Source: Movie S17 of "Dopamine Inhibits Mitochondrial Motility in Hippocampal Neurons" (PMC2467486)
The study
The authors culture hippocampal neurons from embryonic day 18 rats, label their mitochondria, and film them for two hours before and two hours after adding drugs that act on dopamine receptors or related signalling pathways, to test whether mitochondrial movement changes.

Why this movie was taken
It is the before-treatment recording of a before/after pair for IBMX (100 µM), used to raise cAMP directly. No IBMX is present yet. Mitochondria carry a lentivirus-delivered fluorescent protein, MitoEYFP according to the general methods (shown green). Single panel, widefield fluorescence, 63× objective, neurons at about 17–21 days in culture. The blue lines are drawn on; the paper does not explain them, but they probably mark the process of interest. Frames are about 30 s apart; the printed clock runs from 00:00:00 to 01:59:28 (h:min:s). Scale bar 10 µm.

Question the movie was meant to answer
How do the mitochondria behave over two hours without the drug (which stay put, which shift back and forth, which travel, in what direction and how fast), as a baseline for comparison with the recording after IBMX?

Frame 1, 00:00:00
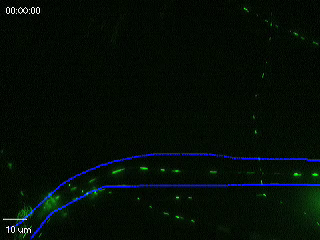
A mature hippocampal neuron keeps its mitochondria spread along its processes, where they supply ATP and buffer calcium far from the cell body. From other work, kinesin-1 carries them toward microtubule plus ends and dynein toward minus ends, coupled through Miro and TRAK adaptors, while anchors such as syntaphilin hold many axonal mitochondria in place. Dopamine receptors can raise or lower cAMP; IBMX blocks the phosphodiesterases that degrade it, so the paired recording will ask whether raising cAMP directly changes this traffic. Here there is no drug, so any movement reflects the neuron's own activity.

At the start, the outlined process holds a single file of separate mitochondria, mostly short rods about 2–5 µm long, some with gaps of around 10 µm between them. That sparse spacing suggests an axon, though without an axonal or dendritic marker this is a guess. Thinner neurites crossing or running nearby carry smaller, dot-like mitochondria. The blurred glow at the edge near one end of the outlined process may be an out-of-focus cell body, but its connection to this process is unclear, so anterograde and retrograde cannot yet be assigned. One frame also cannot separate anchored mitochondria from those pausing or in transit.

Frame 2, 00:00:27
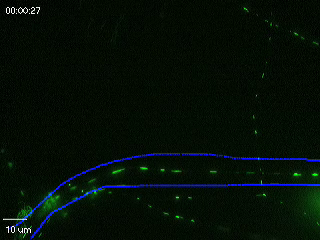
Over this first half-minute the neuron holds its mitochondria in place. Every clearly resolved mitochondrion in the outlined process, and those in the crossing and neighbouring neurites, keeps its position, length and spacing to within about half a micrometre. In other neurons, motor-driven mitochondria typically run at roughly 0.1–1 µm/s, so sustained travel would have carried one about 3–27 µm in 27 s, which would be easy to see against gaps this wide. None of these mitochondria was therefore on a sustained run.

Anchoring, for example by syntaphilin, or motors held off the microtubule by local calcium acting through Miro, could each produce this stillness, and so could a short pause; only longer observation can separate them. Near the crowded bend, small faint mitochondria look slightly different, but blur there makes a focus change as likely as movement.

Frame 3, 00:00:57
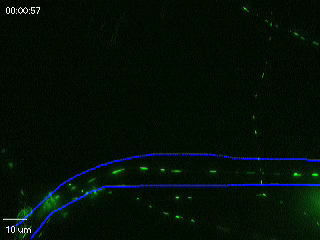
The neuron still holds its mitochondria where they were. Across nearly a minute, the well-focused rods along the straight part of the outlined process and the dots in the crossing and neighbouring neurites keep their positions and spacing, with no sign of one entering or leaving a gap. This weakens the idea that they are only in very brief pauses and fits docking or motors that are not engaged, although one minute is too short to call any of them permanently stationary.

Near the bend, one blurred mitochondrion looks shorter and rounder than before, and the small bright one beside it shifts by no more than a few tenths of a micrometre. A tethered organelle can wobble or tilt like this, probably through thermal motion, cytoskeletal jostling or brief motor tugs. A slight focus change could look the same, so this is not evidence of transport or of a true shape change.

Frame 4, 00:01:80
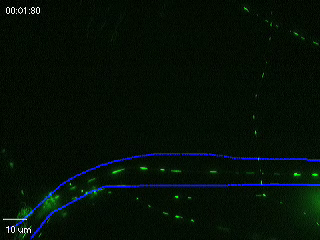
The neuron still keeps its mitochondria parked. This frame's printed seconds cannot be right, but it is probably about 1 min 30 s at the stated frame spacing. The rods along the straight part of the outlined process hold their order, length and gaps, and none has entered or left. Three successive intervals without a run make docking or disengaged motors a better explanation than very brief pauses.

Near the bend, the blurred mitochondrion that had looked short and round is elongated again, so its earlier change was not lasting fragmentation or shortening. Reversible tilting or a focus change fits better. The small bright mitochondrion beside it moves only about 0.3 µm. In the neighbouring neurites, several dots shift by up to about half a micrometre. Slight flexing of the neurites or jiggling of tethered organelles could do this; it is too small and brief to count as directed transport.

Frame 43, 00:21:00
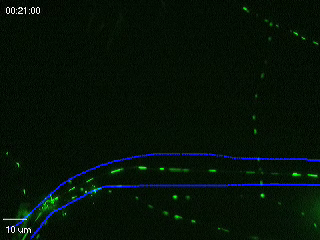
The neuron sends one small mitochondrion after another along the outlined process toward the bend, while the main rods stay docked. Each enters from beyond the crossing neurite. One runs from about 00:02:30 to 00:04:30 and a second follows until 00:06:00; a fainter one, probably a third, passes near 00:10. Each covers about 65 µm in 1.5–2 min, or 0.5–0.75 µm/s. Mean speeds reported for axonal mitochondria of mouse hippocampal neurons are about 0.6 µm/s (PMC4865487), so motors are the likely cause; with polarity unknown, this could be kinesin or dynein. At about 00:10 a faint dot parked since the start leaves its gap, probably also toward the bend, so not every parked mitochondrion is firmly anchored.

Another traveller is now under way. It enters at about 00:19, crosses the neurite with steps of about 12, 3.5, 6 and 14 µm, and lies against a rod as an added segment. Its changing step length suggests runs broken by brief pauses. The travellers pass the main rods without displacing them, which makes docking of those rods much likelier than pausing.

Below the process, the faint rod beside a bright mitochondrion has faded, and a dot near it has crept about 5 µm away. The bend's glow resolves into slender mitochondria, so focus has shifted and apparent thickening in thin neurites is not swelling.

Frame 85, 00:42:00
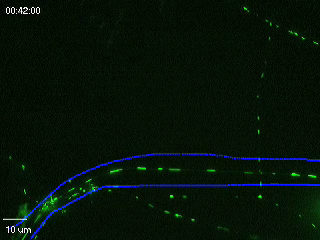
The neuron keeps the traffic flowing mainly toward the bend, past main rods that shift by less than about 1 µm. The traveller lying against a rod at 00:21:00 pauses there for about a minute, then continues past the remaining rods and reaches the bend by about 00:24; it neither fused nor stayed.

A fainter mitochondrion then runs the other way, covering about 55 µm away from the bend in 3 min (about 0.3 µm/s) and passing the crossing neurite by 00:27. The process therefore carries traffic in both directions, so probably both kinesin and dynein are active. Between about 00:29:30 and 00:40, three travellers enter within about two minutes of one another and head for the bend. The first covers some 85 µm in 3 min, nearly 0.5 µm/s. At least one of the others lingers beside a rod for about 4 min before running on, so contact with a resident can be a pause and not a capture. Their identities are uncertain where they overlap.

Part of the crossing neurite has moved sideways by 1.5–2 µm, carrying several mitochondria. Below the outlined process, two neighbours shift about 1.5 µm together and keep their spacing. Flexing or sliding neurites explain these group shifts better than motors pulling each mitochondrion separately.

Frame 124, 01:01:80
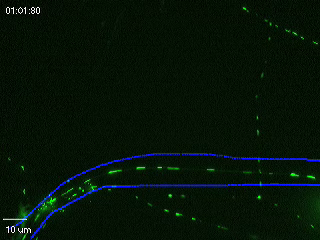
The neuron sends two more mitochondria along the straight stretch to the bend, at about 00:43–00:47 and 00:49:30–00:52:30. Each crosses about 80 µm at roughly 0.35–0.5 µm/s while the main rods stay docked and shift by less than a micrometre. No traveller crosses the straight stretch in the last minute and a half.

The bend holds the clearest change. After the second traveller gets there, a small mitochondrion, probably the same one, shuttles back and forth over about 10 µm between the bend's resident mitochondria for the next ten minutes. Beside one resident, about 3 µm long, it makes a slender strand of roughly 5–6 µm that seems to appear within half a minute. The strand is therefore better read as two mitochondria lying end to end than as one being stretched, although brief fusion cannot be excluded. Back-and-forth movement of this kind fits opposing kinesin and dynein motors alternating on one organelle, or a motor repeatedly meeting an obstacle; the movie cannot tell which.

The rod nearest the bend now shows a faint notch about two thirds of the way along, away from its bend-side end. It may be constricting, or it may always have been two mitochondria lying end to end.

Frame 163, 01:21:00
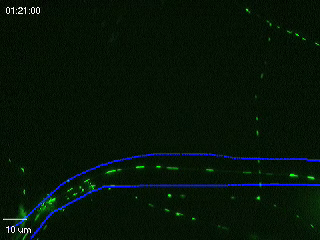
The neuron shows a true reversal. The mitochondrion that shuttled in the bend first goes slightly farther along it, then, from about 01:02:00, runs back into the straight stretch. It covers some 30 µm in 2.5 min, passes the rod nearest the bend, stalls just beyond it for about a minute, and returns toward the bend by about 01:07:30. One organelle can thus switch direction, presumably by changing which motor is engaged. Its departure explains why the bend's slender strand is now a short rod again.

Traffic then peaks: between about 01:07:30 and 01:14:30 at least three mitochondria follow each other to the bend at roughly 0.25–0.45 µm/s. The main rods stay docked.

The rod nearest the bend now has a clear gap. Rod and piece measure about 4.4 and 2 µm, and together span about 7 µm, compared with 5.5–6 µm an hour in. The gap lies at the earlier notch, closes at times as travellers pass, and is steady for the last few minutes as the rod slides toward the bend. That favours division in place, probably by Drp1, or two end-to-end mitochondria drifting apart, over a newcomer stopping there.

In the distant neurite, a whole row shifts about 1 µm together, which fits neurite movement rather than individual transport.

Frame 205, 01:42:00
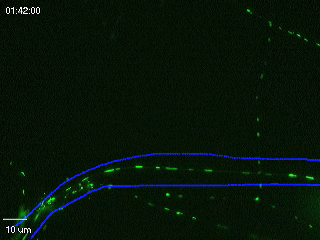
The neuron moves mitochondria in both directions past its docked rods. A bright one crosses about 85 µm to the bend at 01:23–01:25:30, near 0.6 µm/s. About a minute later a faint one, roughly 2 µm long, comes the other way, covers some 17 µm in a minute, reaches a rod and falls back several micrometres into the gap behind it. There it stays to the end of this interval, wandering by 1–3 µm. It is held loosely, not rigidly docked, perhaps by opposing motors or a flexible tether.

Another traveller enters at about 01:36:30, runs toward the bend at about 0.4 µm/s, passes the faint piece without visibly moving it, and waits beside a small resident for about a minute. It then resumes, and its last steps carry it through the bend, about 15 µm in 30 s. The slender segments that appear briefly in the bend are therefore most likely one organelle finishing a long run.

The gap in the rod nearest the bend persists, some 21 minutes after it became steady.

Below the process, a small mitochondrion already on the move travels about 7 µm farther in 2 min, then stops and jiggles on the spot, while an older faint dot creeps only about 3.5 µm. This neurite has its own directed traffic.

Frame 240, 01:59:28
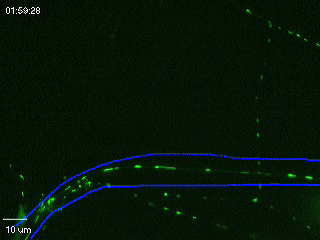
The neuron ends its drug-free baseline with mitochondria running in opposite directions past docked rods. Near 01:48 a small one runs toward the bend, waits beside the rod nearest it for about a minute and a half, and moves on. The faint piece in the gap wanders until about 01:52, shifts to the next rod, and at about 01:57 leaves away from the bend, crossing the neurite with steps of about 8, 18 and 9 µm (up to 0.6 µm/s). Its half-hour stay was temporary, and it left in the direction in which it had arrived.

At almost the same moment a longer mitochondrion enters from the far end and runs toward the bend. The two appear to pass each other beside the crossing neurite, so both directions are probably served by motors on the same microtubules or on neighbouring ones. The inbound one covers about 50 µm in 2.5 min, overlaps one rod and now bridges it to the bright dot beyond, its last step only about 4 µm. This sequence favours arrival over growth of the rod; contact is not evidence of fusion.

The pair near the bend persists after some 38 minutes. The baseline is therefore a fixed row of docked mitochondria with small travellers passing, mostly toward the bend, as the comparison for raised cAMP.

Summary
The neuron keeps a fixed row of mitochondria docked along the outlined process, where they can supply ATP and buffer calcium locally, and sends a steady trickle of small ones past them. From 00:00:00 to 01:59:28 the main rods keep their order and, apart from the one nearest the bend, nearly their spacing. At least fifteen travellers run toward the bend, several crossing the whole straight stretch of about 80 µm in 3–5 min; the busiest spells are about 00:30–00:40 and 01:07–01:14.

Movement away from the bend is rarer and usually fainter: one run at about 00:24–00:27, one that leaves the bend at about 01:02 and turns back, and one that enters at about 01:26, lingers in a gap for half an hour and leaves at about 01:57. By 01:21:00 the rod nearest the bend is split from a small piece, at a notch visible earlier, so division or separation of two touching mitochondria is likelier than arrival. Anchors such as syntaphilin, known to immobilize axonal mitochondria (PMC4930613), could explain the docking, but no anchor or motor is labelled here.

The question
Largely answered. Most mitochondria in the straight stretch stay put. Travellers move at about 0.2–0.75 µm/s averaged over a run, pauses included; most probable speeds reported in mouse hippocampal axons are about 0.25 µm/s retrograde and 0.5 µm/s anterograde (PMC4865487). Roughly one passes toward the bend every 7–8 min, in clusters. One mitochondrion clearly reverses (01:02–01:07:30), after shuttling in the bend for some ten minutes. Anterograde and retrograde cannot be assigned without a traced cell body, and at 30 s per frame two travellers close together can be confused. In the paired recording after IBMX, what appears to be the same process shows only about three such passages, all toward the bend, while its rods stay docked. That suggests less traffic, but it is one pair, its opening minutes are dim, and time in culture could also matter.

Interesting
The traffic is strongly one-sided: the sum of steps between successive frames is far above chance toward the bend and near chance the other way. Outbound travellers may be too faint to see, or return by another route, or the segment may be gaining mitochondria downstream. I am confident of the bias, not its cause. Marking the axon's start and photoconverting mitochondria on each side would tell.

The docked rods move together about 2–3 µm toward the bend over two hours, nearly keeping their gaps, while a pair below slides about 5 µm and the distant neurite moves about 1 µm the other way. Stage drift alone cannot explain this, so whole neurites, or their cytoskeleton, are probably sliding under tension; docked mitochondria have been used elsewhere as markers of such bulk movement (PMC3823856). Tracking a membrane label, substrate beads and photobleached marks on microtubules would separate these.

Several travellers wait one to four minutes beside a resident and then run on, without visible fusion. Such sites may slow arrivals, perhaps at presynapses with raised calcium. Confidence is low. Imaging a synaptic marker and calcium during pauses would test it.

